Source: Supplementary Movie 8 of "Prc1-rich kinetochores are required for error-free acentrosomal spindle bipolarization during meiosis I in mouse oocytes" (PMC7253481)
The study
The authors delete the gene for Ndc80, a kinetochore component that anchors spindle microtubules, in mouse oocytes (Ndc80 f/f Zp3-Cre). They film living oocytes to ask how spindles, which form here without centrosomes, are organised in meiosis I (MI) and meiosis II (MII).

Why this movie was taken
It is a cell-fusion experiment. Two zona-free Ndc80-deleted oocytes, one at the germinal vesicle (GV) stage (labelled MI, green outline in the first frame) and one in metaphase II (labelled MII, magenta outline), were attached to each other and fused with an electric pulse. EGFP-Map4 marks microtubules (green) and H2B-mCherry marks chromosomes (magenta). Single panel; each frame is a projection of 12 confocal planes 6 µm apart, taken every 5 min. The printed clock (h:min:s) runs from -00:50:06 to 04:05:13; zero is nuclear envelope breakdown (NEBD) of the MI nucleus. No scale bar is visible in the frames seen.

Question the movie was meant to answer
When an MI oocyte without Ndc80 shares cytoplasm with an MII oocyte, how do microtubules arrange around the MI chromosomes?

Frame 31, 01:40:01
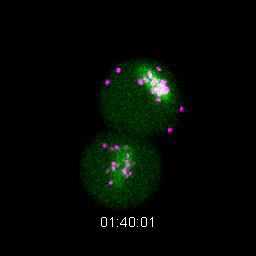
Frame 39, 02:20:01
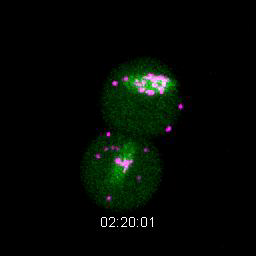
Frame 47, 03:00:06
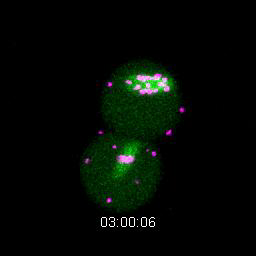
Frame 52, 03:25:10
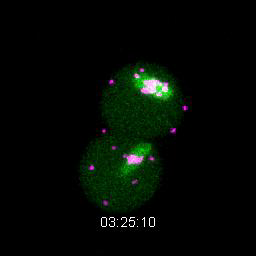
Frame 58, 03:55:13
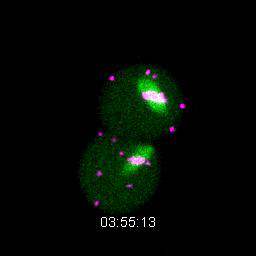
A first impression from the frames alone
Ndc80-less MI chromosomes form a bipolar-looking array and also a compact plate. Seen: bivalents line the flanks of a diffuse column at 01:15-01:40, clump at one level from about 01:45-01:55, and form a dense bar with Map4 on both sides by 02:55-03:00 that lasts to 04:05. Established: Ndc80 is needed for timely MI bipolarity and normally for end-on anchorage. Inference: MII cytoplasm may restore antiparallel crosslinking, and once the array is bipolar, arm-directed forces may be enough to congress most bivalents. The plate is a second result beyond the bipolar microtubules.

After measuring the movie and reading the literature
Chromosomes lacking Ndc80 still gather at mid-spindle
In one filmed pair of fused mouse oocytes lacking the microtubule-gripping protein Ndc80, roughly half of the younger partner's chromosome signal packed into a band at the middle of a two-ended spindle and stayed there for about two hours, while much of the rest lay away from the spindle.

What is missing comes first. This is one fused pair, in projection. MI-MI fusions, 3D stacks, the other nine fusions and motor or Prc1 tests are not available, so cause and mechanism are untested.

What is seen: up to about 1:40 the MI chromosomes lie along the flanks of a Map4 column. Between 1:45 and 1:55 two groups form either side of it at one level, and by 2:10-2:25 they merge into a bar. Spread along the axis, scaled to spindle half-length, drops from 0.36 to 0.17 and is 0.22 in the last hour, under all nine thresholds. A control metaphase I plate gives 0.20-0.23 by the same measure, and an unfused deleted MI oocyte in Movie 1 gives 0.47-0.63. Background Map4 in the two halves is nearly equal by NEBD, as expected after fusion.

What goes against a clean plate: the central band holds only 41-52% of the H2B signal in that half after 2 h, so 'most bivalents' is too strong. The central share dips to 0.80 at 3.5 h, no better than the best early frames. The bar crosses the axis at 72-80° at 2.3-2.8 h, then stays put while the axis turns, down to 36-42°. A held clump fits that well. The measure also falls briefly to 0.19-0.21 in two Movie 5 oocytes that later disperse, so duration, not one frame, is the evidence.

The reader's explanation, that bipolarity plus arm forces may be enough, is partly supported. DNA beads without kinetochores stay at the equator in MII mouse eggs. But the paper describes deleted MII spindles and truncated-Ndc80-rescued MI spindles as bipolar and badly misaligned, and its Prc1-rescued example has scattered DNA. In this movie the MII chromosomes are at their most spread when the MI set is tightest, though they too compact near 1 h and 4 h. Bipolarity alone therefore does not predict the band.

The paper reports bipolar spindles in 10 of 10 fusions and pictures the bar in the Fig. 6a inset; in what I read it does not discuss the bar, its timing or the chromosomes lost in fusions. That count does not cover plates: the plate count here is 1 of 1. It is a new case of a known kind. Scoring plate width, 3D shape and retained chromosomes in all ten fusions, with MI-MI fusions as control, would decide it.

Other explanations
1) Passive clump (about 30%): chromosomes meeting in the narrowing column stick together. For: bar keeps its image direction as the axis turns; large H2B clumps in an unfused deleted oocyte (Movie 5). Against: groups reach one level before merging; bar crosses the axis at 2.3-2.8 h.
2) Survivor effect (about 10% alone): off-centre chromosomes leave, central ones remain. For: chromosomes at the periphery; on-spindle share 0.77 to 0.67 in a check. Against: a check finds that share nearly flat (about 0.5-0.6 throughout) while spread halves.
3) Projection or passing state (about 10%). For: passing band at 0.19 in the DeltaN oocyte and one 0.21 frame in the unrescued one. Against: held over 24 frames with Map4 on both sides.
4) Fusion failed (unlikely): Map4 background equalises; unfused deleted oocytes were stably bipolar in 0 of 58.

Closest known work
PMC7253481 (opened, source): same experiment; bar pictured, not described in what I read. PMC2664963 (opened by keyword; nearest independent paper): kinetochore-free DNA beads in MII mouse eggs form bipolar spindles and stay at the equator in metaphase; differs in using beads, and shows holding rather than dispersed MI chromosomes gathering. It also cites earlier work that K-fibres are not needed for congression in mouse meiosis I. PMC4608789 (opened by keyword): Drosophila oocytes without NDC80 keep lateral prometaphase movements, CENP-E needed for alignment; no true congression from dispersed chromosomes. PMC3659288 (opened by keyword): Hec1-depleted mouse MI oocytes, bipolarity defects mostly not rescued by cyclin B2; no fusion in passages read. PMC4481507, PMC5372006, PMC8629431: search listing only. Left as new: one example of Ndc80-less MI chromosomes going from dispersed to a lasting central band after fusion with an MII oocyte.

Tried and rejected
Fusion failure (Map4 background equalises). Threshold artefact (nine settings agree). Repeated frames. 'Any bipolar Ndc80-less spindle keeps a plate': contradicted by the examples in Movies 1 and 5 and Fig. 5c. Bivalent counting abandoned: spots touch, mCherry saturates, and the object list also caught the printed clock. MI/MII contrast narrowed: the MII set compacts to 0.31 at 1.0-1.3 h and 0.29-0.32 near 4 h, so it is strong only around 2-3 h. Bar angle before 2.2 h is not meaningful (bar not yet formed).

